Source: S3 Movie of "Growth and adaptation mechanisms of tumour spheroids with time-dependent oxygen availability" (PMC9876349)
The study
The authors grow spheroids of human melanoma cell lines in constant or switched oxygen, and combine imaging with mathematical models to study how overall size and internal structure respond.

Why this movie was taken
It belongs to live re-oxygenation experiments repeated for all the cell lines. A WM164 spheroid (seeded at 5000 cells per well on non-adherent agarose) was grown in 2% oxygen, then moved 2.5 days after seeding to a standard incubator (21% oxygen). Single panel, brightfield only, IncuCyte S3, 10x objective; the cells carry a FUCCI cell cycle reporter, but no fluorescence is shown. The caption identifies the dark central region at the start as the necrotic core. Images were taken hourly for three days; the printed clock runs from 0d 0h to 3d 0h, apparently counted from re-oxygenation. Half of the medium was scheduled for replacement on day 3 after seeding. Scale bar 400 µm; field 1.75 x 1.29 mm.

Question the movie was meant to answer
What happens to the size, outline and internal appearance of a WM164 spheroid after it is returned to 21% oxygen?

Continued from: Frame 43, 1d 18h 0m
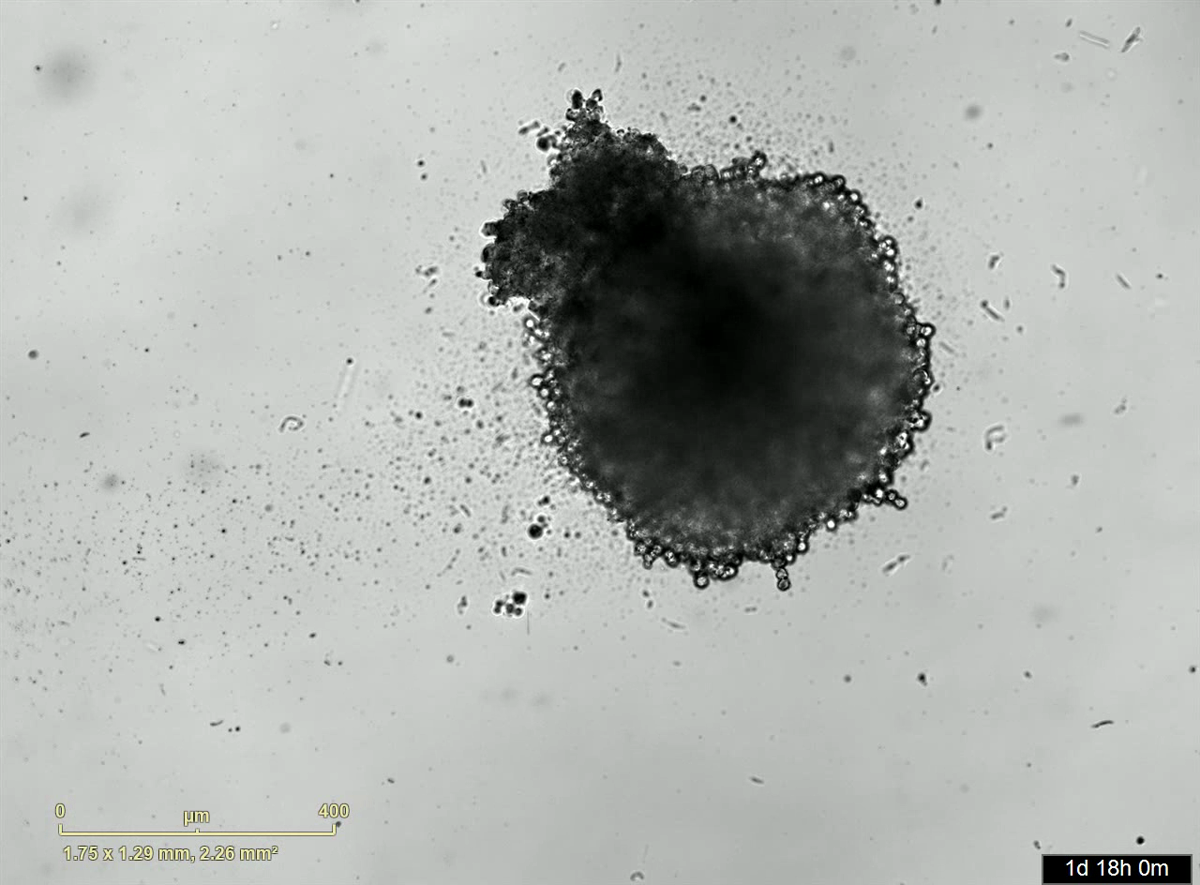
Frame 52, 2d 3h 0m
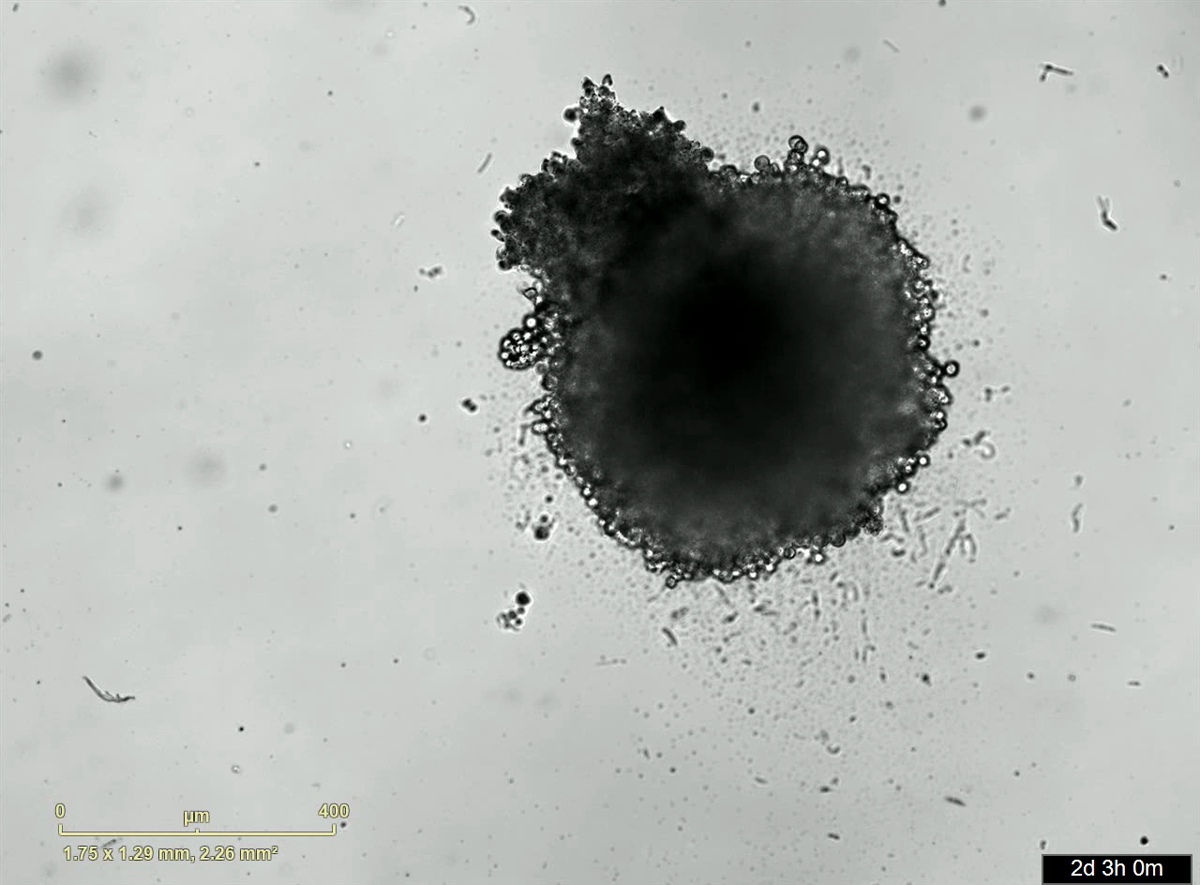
The spheroid keeps growing at an undiminished pace: the cohesive body widens by roughly 15–40 µm over these nine hours, depending on how its beaded edge is counted, to about 580–620 µm, and the silhouette's area rises by about 9%, as in the previous interval. Sustained gain by an attached, cohesive rim favours continuing proliferation in better oxygen, outpacing any death inside and shedding outside, though FUCCI would be needed to show cycling.

The opaque centre deepens and broadens steadily alongside this growth. Thicker tissue alone would darken it, but cells dying again in the middle as the spheroid outgrows its supply would look the same; nothing suggests clearance.

Beside the breach, a few rounded, refractile cells build up over several hours into a knob about 60 µm across, which stands out sharply in the last hour. The whole spheroid turns by about 8° in that hour, so much of the sudden change is probably a new profile; division or weakly adherent cells collecting together may have built the knob itself. Elsewhere, short chains of cells come and go, consistent with a loosely attached outer layer.

The expelled mass stays anchored and turns with the body, without advancing or being re-absorbed. Debris leaves one flank as more collects around another, including thin elongated particles, which suggests drift rather than fresh expulsion.

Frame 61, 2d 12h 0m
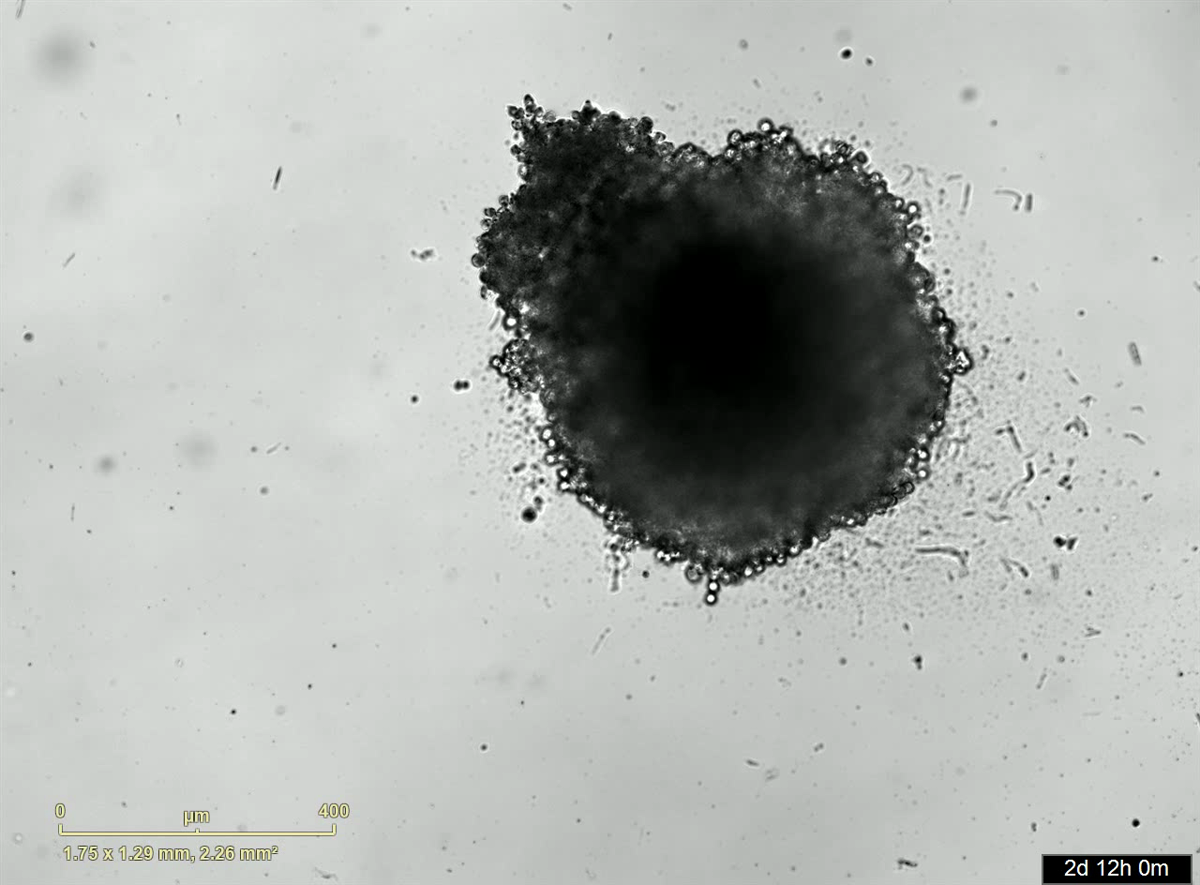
The living body continues to expand, somewhat more slowly in width than before. It now measures roughly 600–640 µm, with a prominent gain where the rim beside the neck bulges outward as a broad shoulder edged with refractile cells. The shoulder builds over several hours, which favours proliferation in a better-oxygenated rim. The body and expelled mass also turn together by about 10°, most of it in a single hour near 2d 10h, so a changed view may add to it.

The expelled mass still reaches about as far beyond the rim as before, carried outward with the growing body, while the tissue around its base has filled in and blurs the neck. Living rim is probably growing up around the breach rather than drawing debris back inside. The knob of rounded cells stays attached for most of the interval, then flattens late; its cells may be joining the rim, dispersing or turning out of profile.

The opaque centre becomes darker and more sharply bounded. This could mean dead material is accumulating again as the spheroid outgrows its supply, but greater thickness or a focus shift could also produce it.

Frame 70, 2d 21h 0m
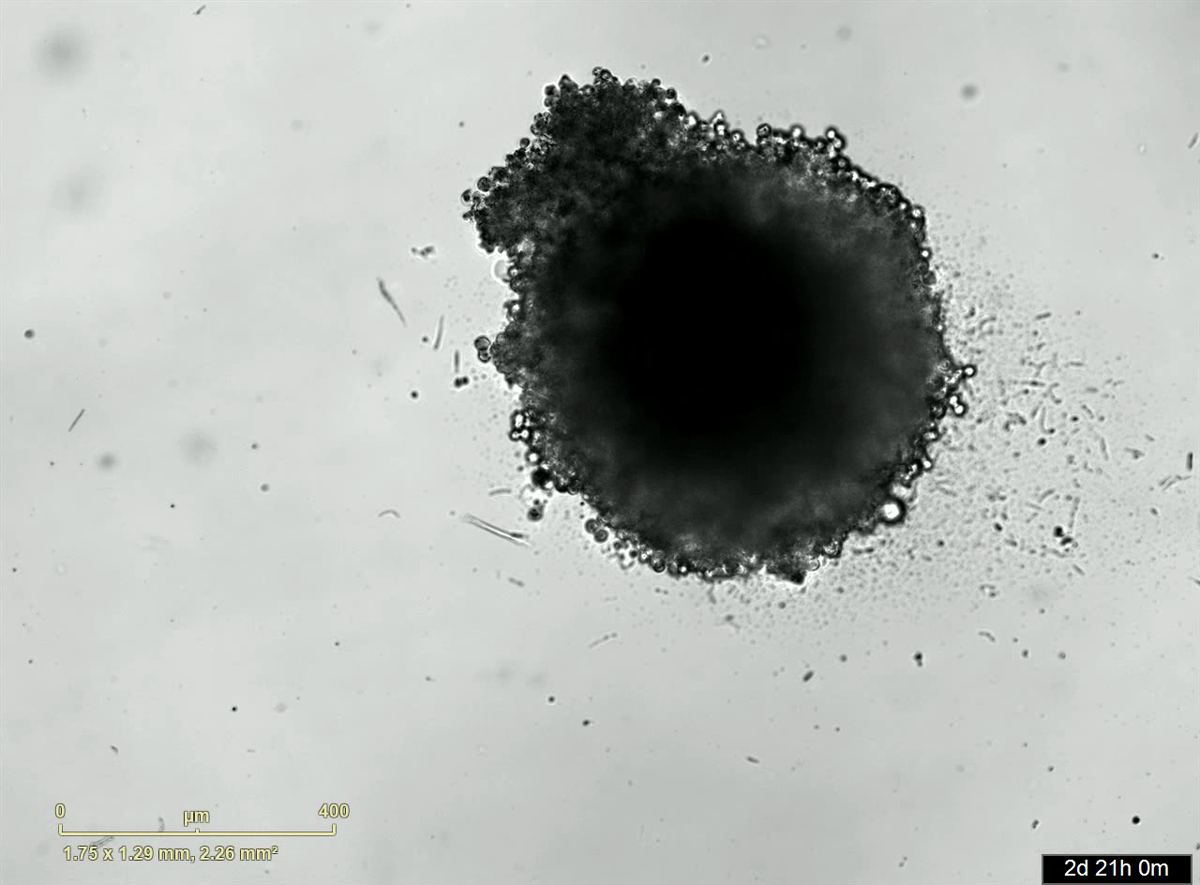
The living body keeps gaining size while its opaque centre grows darker and wider. The cohesive part widens by about 25 µm, to roughly 620–670 µm, and the darkest zone expands gradually over the nine hours to about 350 µm across, from under 300 µm. A steady trend makes a one-off focus shift less likely and supports renewed necrotic accumulation as thicker tissue outgrows its supply. In colorectal cancer spheroids, for comparison, oxygen failed to reach the centre once the radius exceeded about 230 µm (PMC3899881), and this body is now well beyond that, although melanoma cells may consume oxygen at a different rate. Added depth or cell packing could still darken it.

The body and expelled mass turn together by about 10°, back in the opposite direction to the previous turn, so the neck still holds. The expelled mass neither advances nor is drawn inside. The shoulder beside the breach flattens into a broad edge of refractile cells, suggesting rearrangement or turning as well as proliferation.

A smooth, bright rounded body about 30 µm across appears at the opposite flank around 2d 20h and remains. It could be a swollen, dying cell or a membrane bleb, but brightfield cannot establish its fate.

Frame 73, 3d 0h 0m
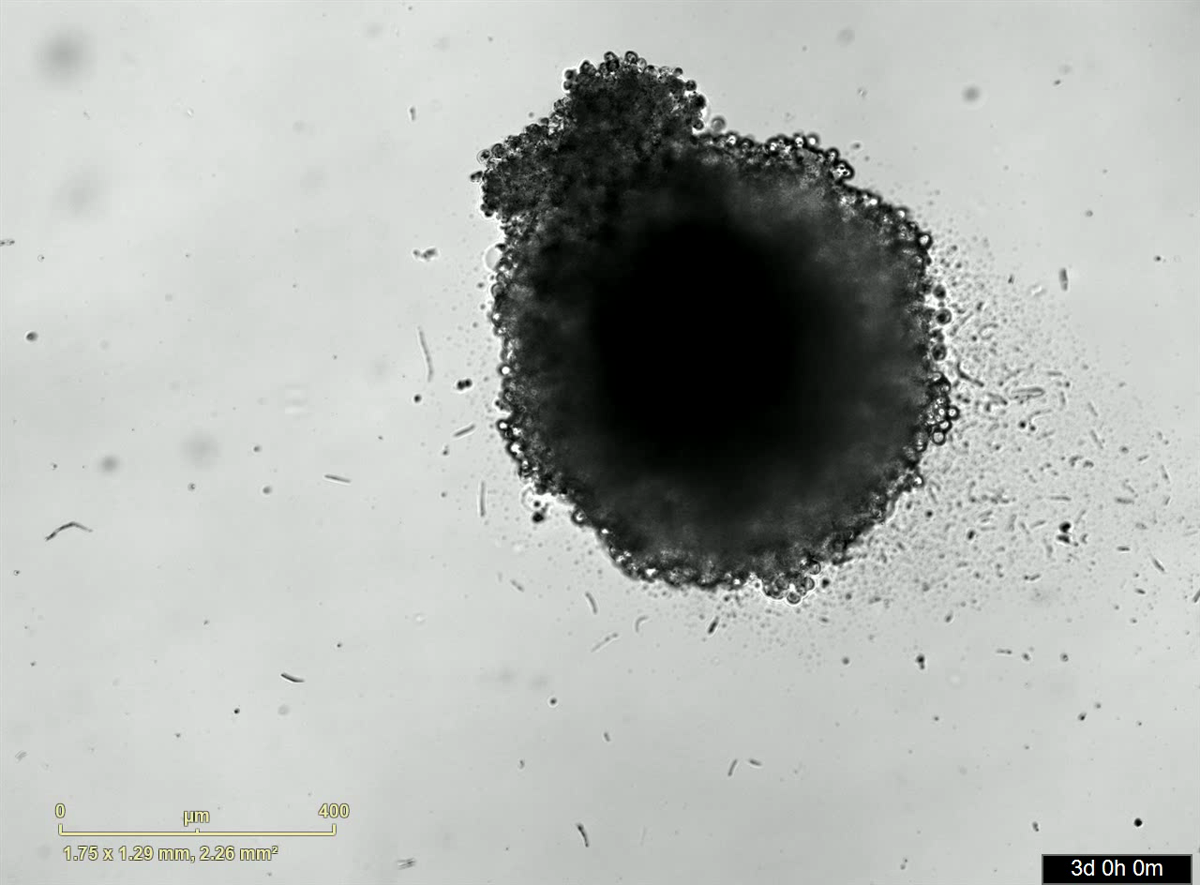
The spheroid ends with its living body cohesive and its expelled core material still attached. The body measures roughly 630–660 µm, a gain too small over three hours to separate from its beaded edge, and the opaque centre stays about as wide and dark. Renewed necrosis therefore remains plausible, but this interval adds no further support.

The outer layer is still rearranging: a small knob of cells on the flank below the neck flattens in the last hour, while refractile cells gather at the far rim. Body and expelled mass turn together by about 6°, deepening the visible notch without fresh expulsion.

The bright rounded body noted earlier lasts until 2d 22h, then vanishes, consistent with rupture, detachment or turning out of view.

Over three days, then, the spheroid widened from roughly 460–490 µm despite expelling core. Re-oxygenated proliferation probably contributed, but without FUCCI or a 2% control this movie cannot prove it.

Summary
A spheroid without vessels lives on oxygen and nutrients diffusing inward, so its structure reflects supply against consumption. At 0 h, after growth in 2% oxygen, this one is a near-circular ball about 460–490 µm wide, with a living rim (presumed) around the core the authors call necrotic. For eight hours it widens by only 2–4%. By 9 h the rim gives way on one side, and by 12 h a granular mass extends about 200 µm beyond it while the centre pales; this is most likely core escaping. By 1d 4h the spheroid has swung round, almost certainly through handling, since the field shifts too and a companion WM983b spheroid swings at the same clock hour; the mass stays attached. The cohesive body widens slowly up to then and steadily from about 1d 9h, with no plateau until at least 2d 21h, reaching about 630–660 µm by 3d 0h. If roughly spherical, that is about 2.5–2.8 times the starting volume, feasible through about one and a half net doublings. From about 1d 9h the centre also darkens and widens, probably because thicker tissue again outgrows its supply.

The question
Partly answered. Size: the cohesive body gains only about 6–9% in the first 18 h, then grows to roughly 35–40% wider than at the start (compare 0d 0h, 0d 18h and 3d 0h). Outline: it changes from near-circular to lobed at 9 h, with the mass largest around 12–18 h and still attached at 3d 0h. Interior: the opaque centre shrinks and pales by 0d 18h, then gradually returns, passing its starting width around 1d 18h and its starting darkness early on the third day. This fits partial core loss followed by renewed necrosis, but brightfield darkness also reflects thickness and focus. The movie cannot attribute these changes to oxygen: it shows one spheroid, with no 2% control or visible FUCCI signal, and the two companion movies are also of re-oxygenated spheroids.

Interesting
1. The rim fails once, locally, after about eight hours. Re-oxygenated cells might contract more strongly, or the core might swell. In the companion WM983b movies the core also moves off-centre, and in one it leaves as a compact body during the second day, so displacement is not unique to this spheroid, but WM164 releases looser material sooner. The breach is clear; its cause is a guess. Replicates at 2% and 21% oxygen, with myosin inhibition and a dead-cell dye, would test this.

2. The expelled mass changes its edge: dark and spiky at 1d 9h and 2d 3h, it is beaded with rounded, cell-like bodies by 3d 0h. Surviving cells may be recovering, or rim cells may be covering the debris; turning or focus could also contribute. Confidence is low to moderate. FUCCI with viability staining and three-dimensional imaging would distinguish these.

3. Elongated particles, some tens of micrometres long, drift through the well from the first hours, and become two to four times more numerous by the end, mostly around the spheroid. Fewer are seen in the companion WM983b movie. They could be agarose fragments, fibres or microbial contamination; contaminants would consume oxygen and nutrients. Their presence is clear, their identity unknown. Microbial culture, DNA staining and cell-free wells would test this.

